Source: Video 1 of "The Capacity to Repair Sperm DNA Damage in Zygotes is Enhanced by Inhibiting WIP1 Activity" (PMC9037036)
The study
The authors expose mature mouse sperm to hydrogen peroxide (0, 25, 50 or 100 µM, 1 h, 37°C) to cause oxidative stress, inject sperm heads into oocytes, and test whether a drug that inhibits the phosphatase WIP1 changes how the zygote deals with sperm DNA damage.

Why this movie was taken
It is one of two movies used to compare the movement of sperm with and without hydrogen peroxide. Sperm came from the cauda epididymis of eight-week-old male mice (B6D2F1 is the only strain named) and swam out into M2 medium with BSA. The file has no descriptive caption; from the file order this is probably the untreated control, but that is not certain. Single panel, greyscale transmitted light, with no fluorescent marker and black borders at the sides. Frame interval, total duration and scale are not given; no clock or scale bar is visible in the first and last frames.

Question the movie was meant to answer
How do the sperm in this sample move, and how are they distributed across the field?

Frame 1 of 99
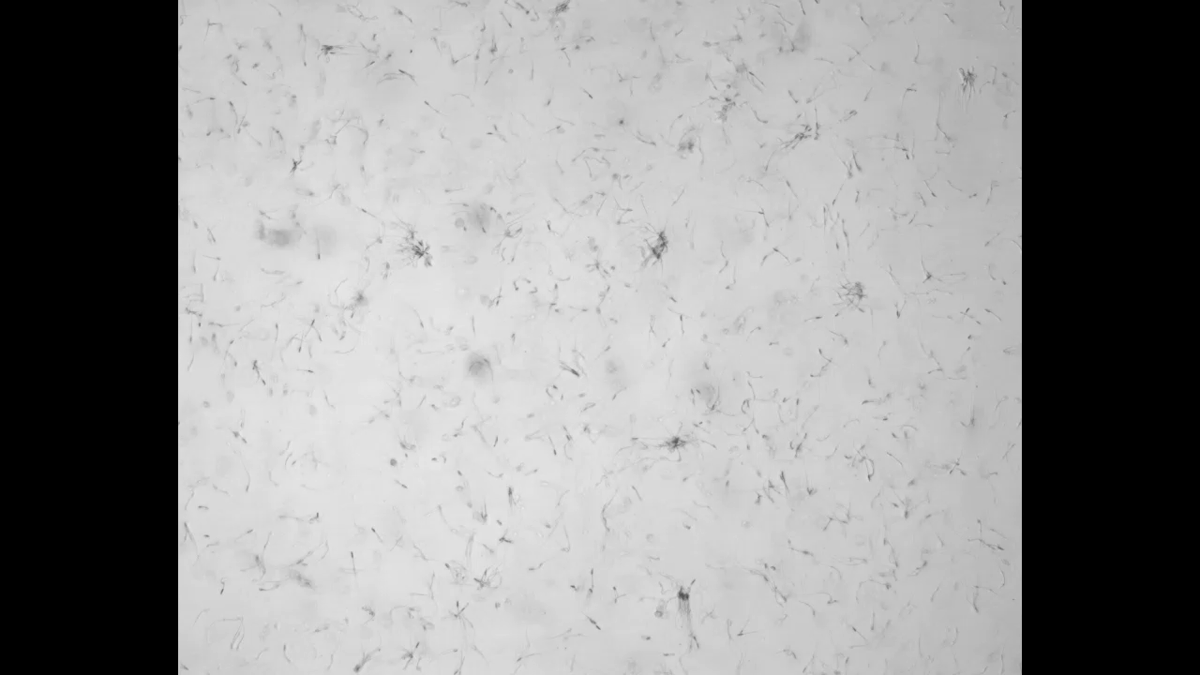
These are mature mouse sperm from the cauda epididymis, each a hooked head of protamine-packed DNA driven by a long flagellum. In mouse sperm generally, dynein motors slide the axonemal microtubules to bend the tail, using ATP from glycolysis along the principal piece and from midpiece mitochondria. Release from the epididymis into bicarbonate- and calcium-containing medium normally switches on this beating through soluble adenylyl cyclase, cAMP and PKA. Peroxide can damage both sides of this cell: it oxidises membrane lipids and motor or metabolic proteins, which slows the tail, and it breaks DNA that the sperm can barely repair, leaving that work to the oocyte. This movie addresses only the first, motility.

At this moment the sperm are spread densely across the whole field, mostly as single cells pointing in all directions, with no shared heading. Many tails are bent or curved, which fits beating, but a still frame cannot separate live bends from fixed ones. Some cells have gathered into small clusters with dark cores, probably sperm stuck together by their heads. In some clusters the tails radiate; in one near the bottom they hang mostly to one side of the core. Head-to-head agglutination is reported in many mammals, and in bull sperm the agglutinated cells were the more motile and viable ones (PMC7463926), so clusters do not by themselves indicate damage. Blurred clumps lie at other depths, so the suspension is several layers deep.

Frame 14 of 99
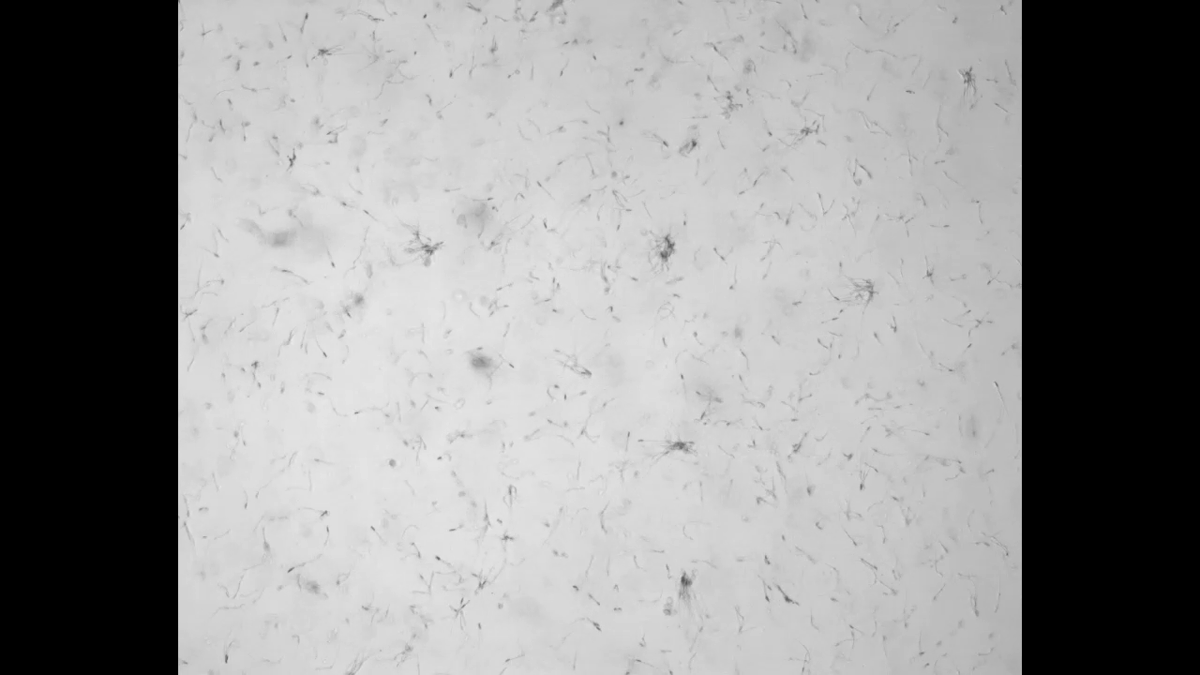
Most of these sperm are actively swimming, so their axonemal dyneins have ATP and are driving the flagella. Single cells take up new positions and headings within a couple of frames, too quickly to follow most of them individually, while a small round particle and a few sperm stay in place. That contrast rules out bulk flow as the main cause and resolves the earlier uncertainty: many of the bent tails are live beats. The stationary minority, including some curled cells, may be immotile or stuck to the dish.

The clusters are much slower but several are not still. The bottom cluster's core has crept upward by more than half its own width, away from the tails streaming below it, and the right-hand cluster has crept rightward with most of its tails to the left. Their members are therefore probably alive and beating, with opposing thrusts largely cancelling and a small surplus pushing the heads forward. A local current could also contribute.

Swimmers remain scattered with no common heading, so the field stays evenly populated. Vigorous motility fits an untreated sample but does not prove it, and it says nothing about DNA integrity.

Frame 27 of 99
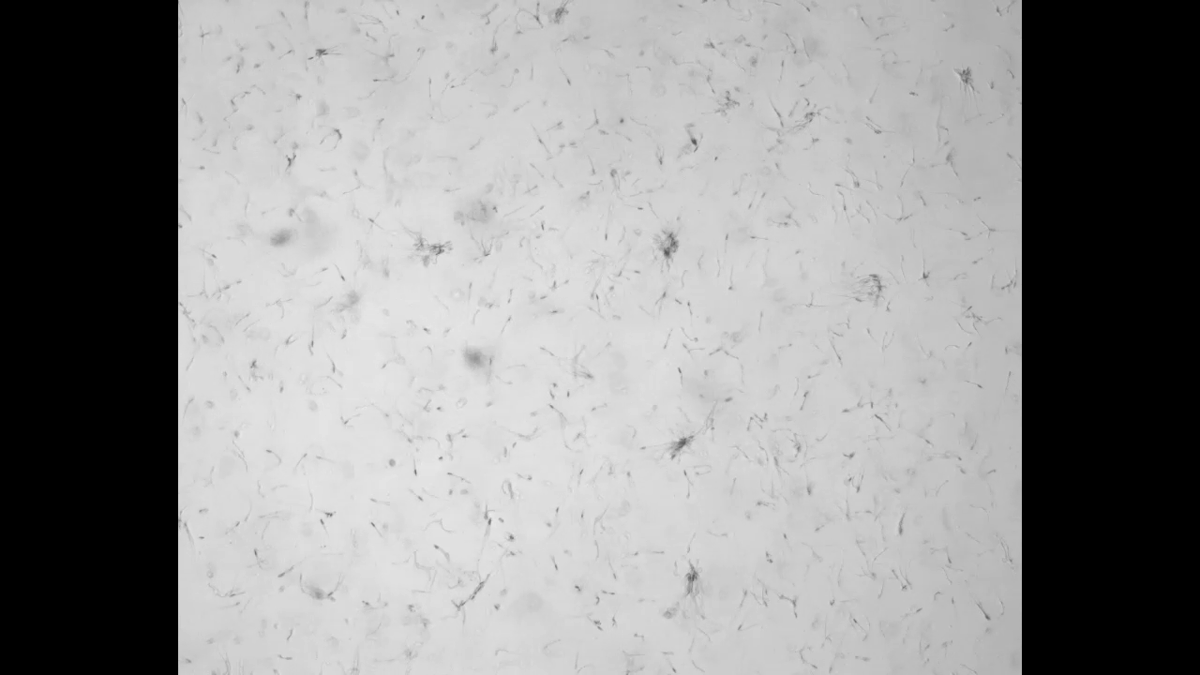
The sperm keep swimming with no visible loss of vigour, so the flagella are still supplied with ATP over this stretch. Free cells again change position and heading between neighbouring views, while small round particles, a curled cell and a few other sperm hold their places. The immotile or attached cells therefore remain a minority.

Several agglutinates continue to creep, heads first. In the right-hand one the heads form an arc along the leading side and the tails stream back to the left, while its core edges right. The bottom cluster moves a similar distance up and right with its tails below, and the left-of-centre one edges right with long tails behind it. Uneven alignment of beating tails probably leaves each a small net push. In deer mice, modelling and imaging likewise found that asymmetric sperm aggregates travel while star-shaped ones nearly stall as their thrusts cancel (PMC4123693). A local current is still possible. The central and lower-middle clusters, with tails all around their cores, move much less.

No gathering or clearing develops among the free swimmers, which fits undirected swimming, with no sign of a shared cue. Without a time scale, swimming speed cannot be judged.

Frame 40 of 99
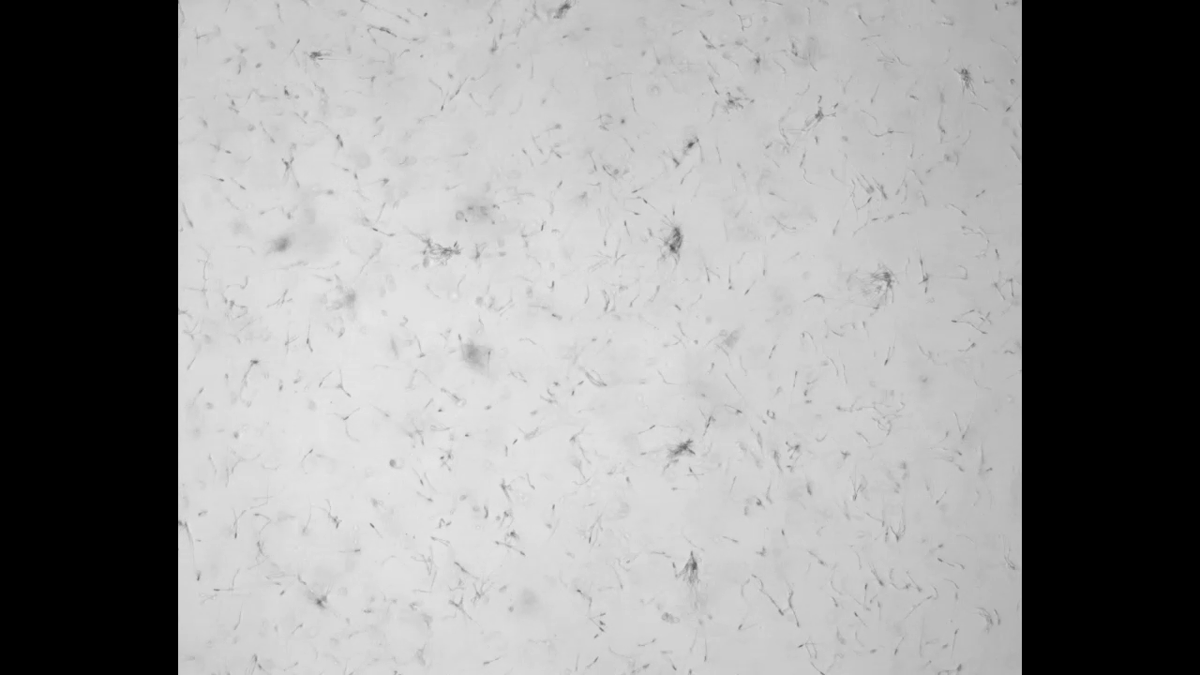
The sperm sustain their swimming, so this interval shows a steady state in which ATP supply and dynein activity still support the beat. Free cells keep changing position and heading too fast to follow most of them individually, and they remain scattered. A few lie roughly parallel on the upper right, but this is probably chance alignment, since the rest share no heading.

The moving agglutinates keep their thrust biased rather than losing it. The right-hand cluster still has its heads on the leading side and its tails splayed behind, to the left and below, and its core has advanced right and slightly up, at least as far as before. The bottom cluster has edged upward with its tails mostly below, and the left-of-centre cluster has moved right with its long tails trailing. Such lasting asymmetry would follow if the heads are bonded in one orientation, so that the members go on pushing the same way.

Elsewhere, a dense elongated group on the lower left has loosened, suggesting that some close groupings are temporary encounters and not firm adhesion.

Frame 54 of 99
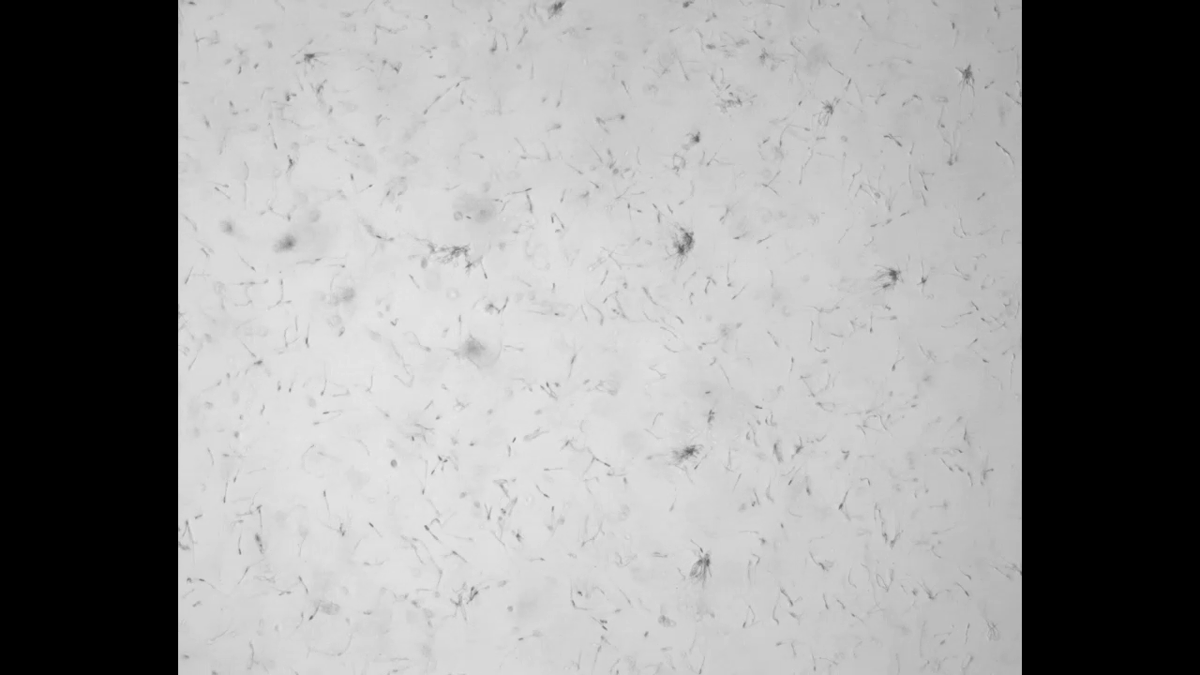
The sperm keep up their swimming. Free cells still swap positions and headings between neighbouring views and stay spread across the field, while a round particle and a few sperm remain in place. Flagellar energy supply therefore shows no sign of failing.

Most of the larger agglutinates creep toward the right, which at first suggests a shared current, but bodies beside them do not follow. An oval body next to the left-of-centre cluster stays put while that cluster moves on, and a round one near the bottom cluster drifts slightly the opposite way. The clusters' own layout explains the motion better: the right-hand, left-of-centre and bottom clusters lead with their heads while their tails trail behind, to the left or below. An upper-left cluster, whose tails point right, instead edges left. Their own beating is therefore the likelier cause. Local stirring remains possible, since the neighbouring bodies may be attached or at another depth. A cluster near the top right hardly moves, perhaps because it is stuck.

A small group of sperm now touches the lower right of the left-of-centre cluster as that cluster reaches it. Persistent dense cores with shifting tails still fit living sperm held together, probably by their heads.

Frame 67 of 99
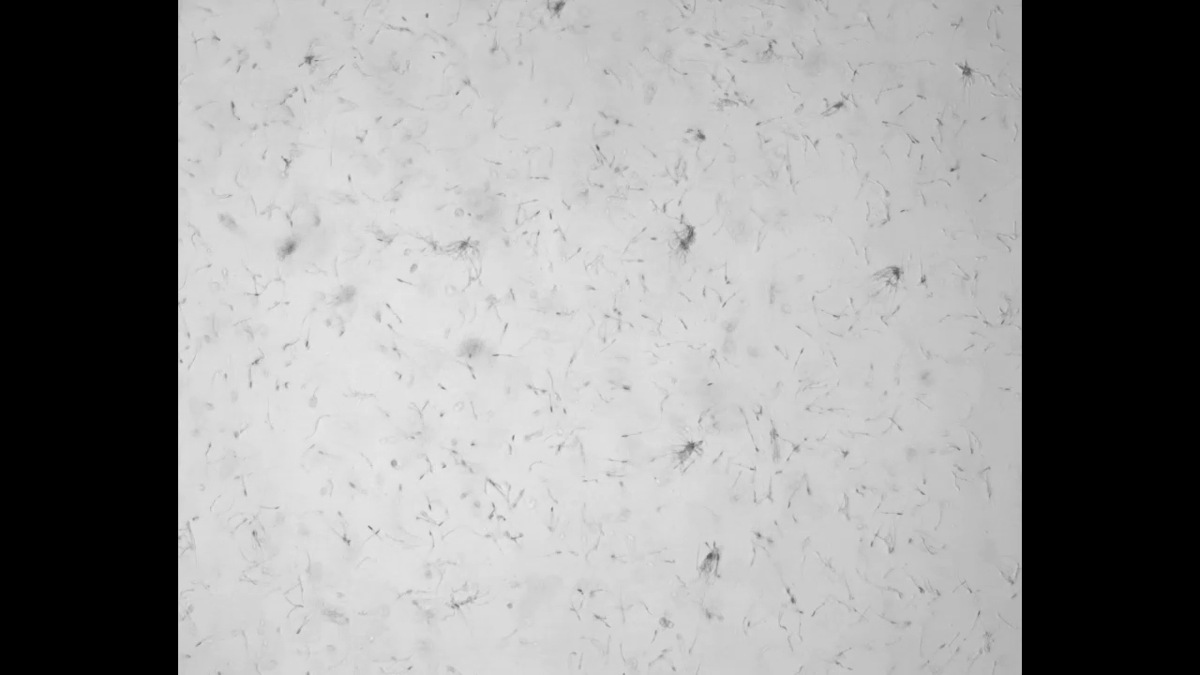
The sperm keep swimming with no visible slowing, so dynein-driven beating remains supported by ATP. Free cells reshuffle between neighbouring views and stay dispersed, while the same round particle stays put.

The agglutinates' creep continues unevenly and still runs away from their tails. The bottom cluster moves right and up with its tails mainly below and to the left and only a few cells projecting above the core. A smaller cluster on the upper right shifts right and slightly up, drawn into an elongated bundle with its tails trailing at the lower left. Both fit their own thrust better than a current, because a round body near the bottom cluster does not move with it. The right-hand cluster keeps its tails trailing but advances only slightly, so the push varies over time. Clusters at the top right and upper left barely move.

The left-of-centre cluster shows adhesion under load. Its core has moved right and up while a tuft of sperm on its left stays where it was, so long strands now stretch between them, and the small group it met hangs its tails from the lower right. None of the main dense cores breaks up over this interval.

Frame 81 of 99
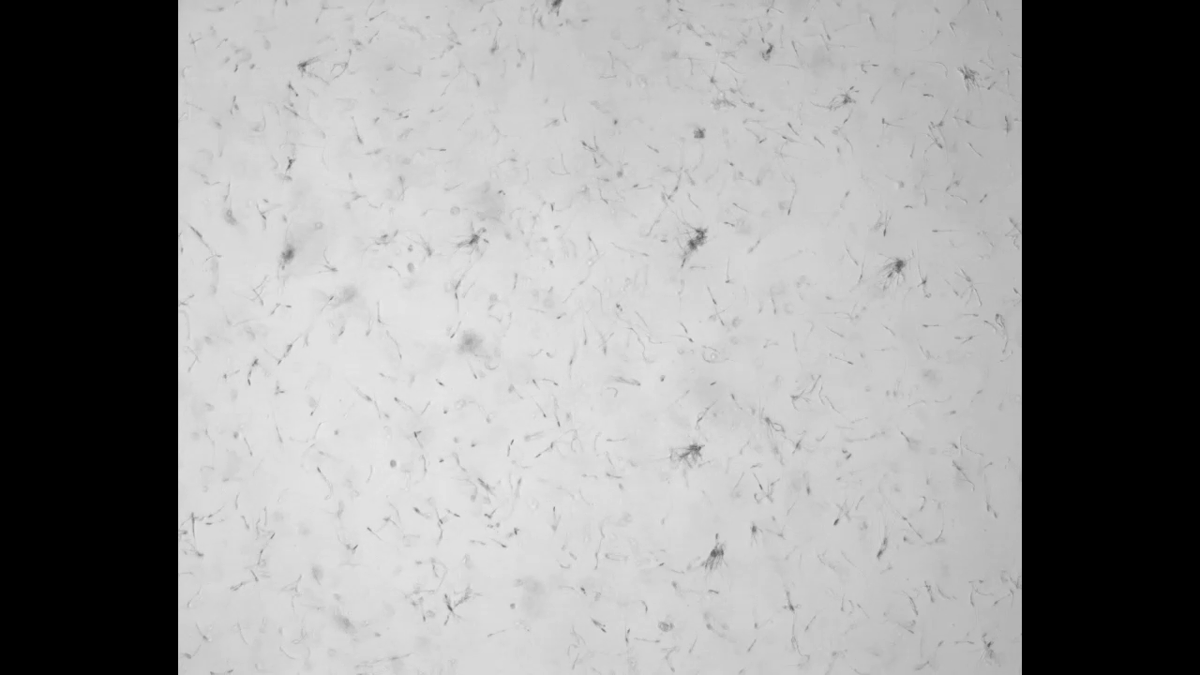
The free sperm keep swimming and stay dispersed, with no sign that dynein activity or ATP supply is failing. The main event is in the left-of-centre agglutinate, which parts from some of its companions. Its core moves right and up, and the tuft on its left, which does not follow, is left behind as a separate small cluster. The group that had hung from its lower right also comes away downward. The dense core stays whole. Adhesion is therefore strong within the core but weak enough at its edge for beating, probably pulling in opposed directions, to separate the groups.

The other movements fit the clusters' own thrust. The central cluster moves right with tails trailing to the left and below, the right-hand and bottom clusters edge up and right with tails behind, and an upper-left cluster goes the other way, left and down, with tails mostly to its right. A single current cannot explain these opposed movements, though local stirring may add to them. Thrust is not always converted to travel: the lower-middle cluster has tails mostly to its left and below yet barely advances, perhaps because it is attached or its beats cancel.

A second upper-left cluster, blurred before, sharpens while fixed particles stay equally sharp, so it has probably moved in depth toward the focal plane.

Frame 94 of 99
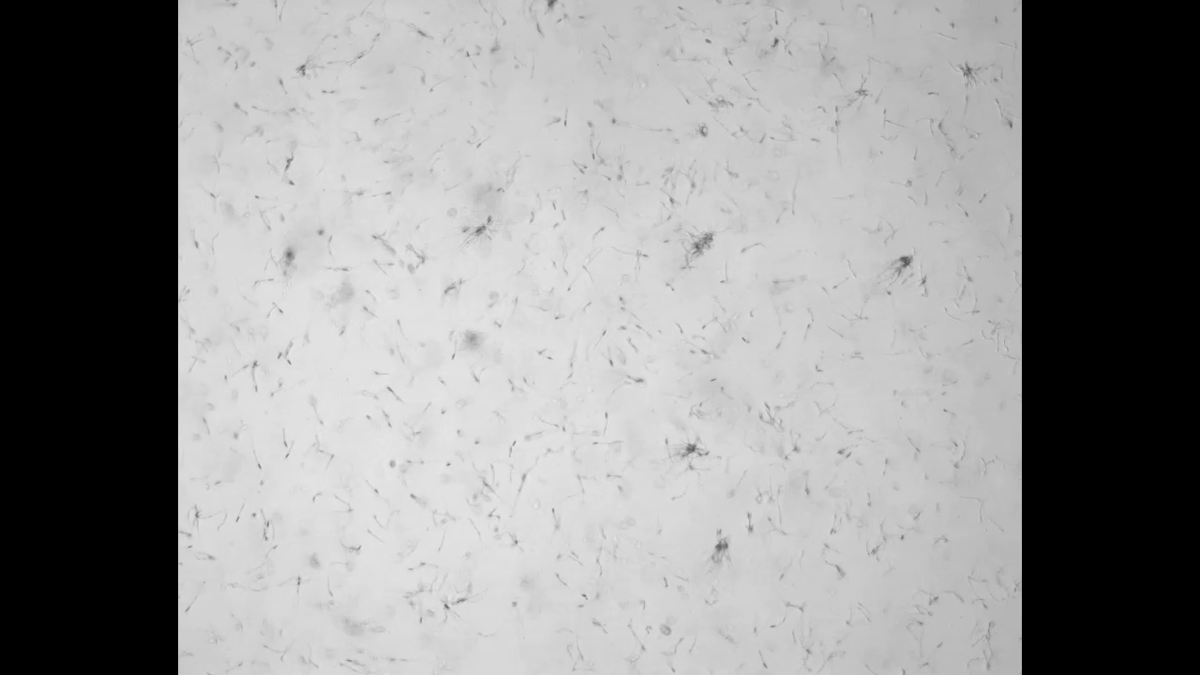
The sperm finish this stretch as motile as they began: free cells still change position and heading between neighbouring views and remain scattered, while small fixed particles hold still. Nothing suggests that ATP supply or dynein activity has run down over the movie.

The agglutinates' own beating remains the likeliest source of their slow drift. The right-hand cluster has drawn into a longer bundle and its core edges up and right, opposite its trailing tails, and the smaller upper-right cluster does the same over a greater distance. The left-of-centre cluster, now free of the sperm it left behind, has turned more steeply upward with its tails below and to the left, so its course follows its own orientation. The bottom cluster still creeps up and right, with tails mainly below and only a few cells projecting above the core. The lower-middle cluster has spread its tails more radially and stays put, as expected if thrusts cancel, although it also hardly moved with its tails to one side, so attachment remains possible.

Overall, the sample combines vigorous, undirected swimmers, a stationary minority and persistent agglutinates. This fits an untreated control, but identifying it requires comparison with the other movie.

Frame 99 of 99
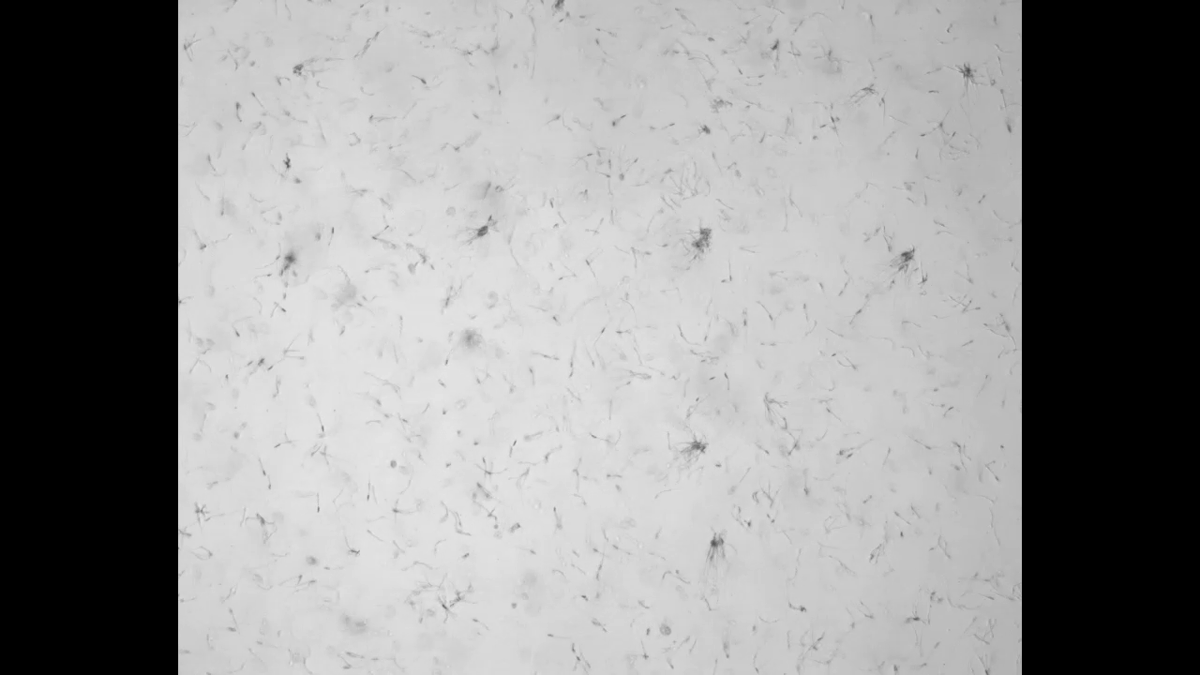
The sperm stay vigorously motile to the end: free cells have reshuffled again and remain scattered, while small fixed particles hold still, so flagellar ATP supply shows no sign of running down.

The agglutinates add to the evidence for their own thrust. In the bottom cluster the tails have drawn into a longer, straighter bundle beneath the core, and the core has edged up and slightly left, away from them. That interrupts its rightward creep and fits a change in the direction of beating better than steady flow. The lower-middle cluster has changed from a radial spread to tails lying mainly left and below, and its core has nudged right and slightly up. My suggestion that it might be attached is therefore weaker, though a loose tether or stirred fluid remains possible. The right-hand cluster continues to edge upward ahead of its tails. These shifts are small, and no main cluster breaks apart.

The movie thus shows sustained, undirected motility with persistent head-to-head adhesion (probably), but cannot report sperm DNA integrity.

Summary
Mouse sperm swim when axonemal dyneins, using ATP, bend the flagellum. Release from the epididymis normally starts this beating through bicarbonate, calcium and cAMP–PKA signalling. Without a time scale, frame numbers are the only clock, and nearly half the frames repeat the one before. At frame 1 the sperm were densely spread, mostly single, with some in clusters. By frame 14 free cells were changing position and heading within a couple of frames while a few particles and sperm stayed put, showing active swimming. This continued to frame 99 at an unchanged level, without gathering or clearing. The dense cores of the main agglutinates persisted, although between frames 67 and 81 the left-of-centre one left a tuft of sperm behind and parted from a group it had met. From frame 1 to 99 several crept up to about 8% of the field width. The central, left-of-centre, right-hand, upper-right and bottom clusters moved rightward, most also upward, an upper-left one moved left and down, and a top-right one barely moved. Most moved heads first with tails trailing, and bodies beside two of them did not follow, so their own beating is the likelier cause.

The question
The movie answers it largely in kind, not in number. Most free sperm swim actively in all directions and stay evenly scattered, alongside a stationary minority and slowly travelling agglutinates. Only about one in eight dark head-like spots has a match at the same place ten distinct images later. In the companion movie about eight in ten do: its sperm nearly all stay in place, including those in its clusters. This contrast makes an untreated control likely here and a peroxide-treated sample likely there, but neither file is labelled, and the dose and time are not given. Speed, beat frequency and path straightness cannot be given without time and space scales and tracking. DNA damage cannot be read from motility.

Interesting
1. Agglutinate cores persist despite beating tails, while loosely joined sperm part from them. Strong adhesion between heads, through surface proteins or damaged membranes, could explain the cores. I am confident of the persistence, less so of head adhesion. The companion movie also has clusters, so motility does not seem to be needed to keep them. High-magnification imaging with viability and acrosome stains would test this, as would counting clusters across peroxide doses.

2. Clusters creep heads first. The right-hand and bottom clusters moved almost exactly opposite the average direction of their tails, and a round body near the bottom cluster drifted the other way. In deer mice, too, asymmetric sperm aggregates travel and star-shaped ones stall (PMC4123693). I am fairly confident that thrust dominates, but stirred fluid could add to it. Tracer beads and immobilised sperm would separate the two.

3. Some sperm and curled cells stay in place among vigorous swimmers. They could be dead, osmotically or oxidatively injured, immature, or merely stuck. I am fairly sure they are stationary, not why. Viability and mitochondrial-potential dyes, with gentle medium flow to reveal attachment, would distinguish these.

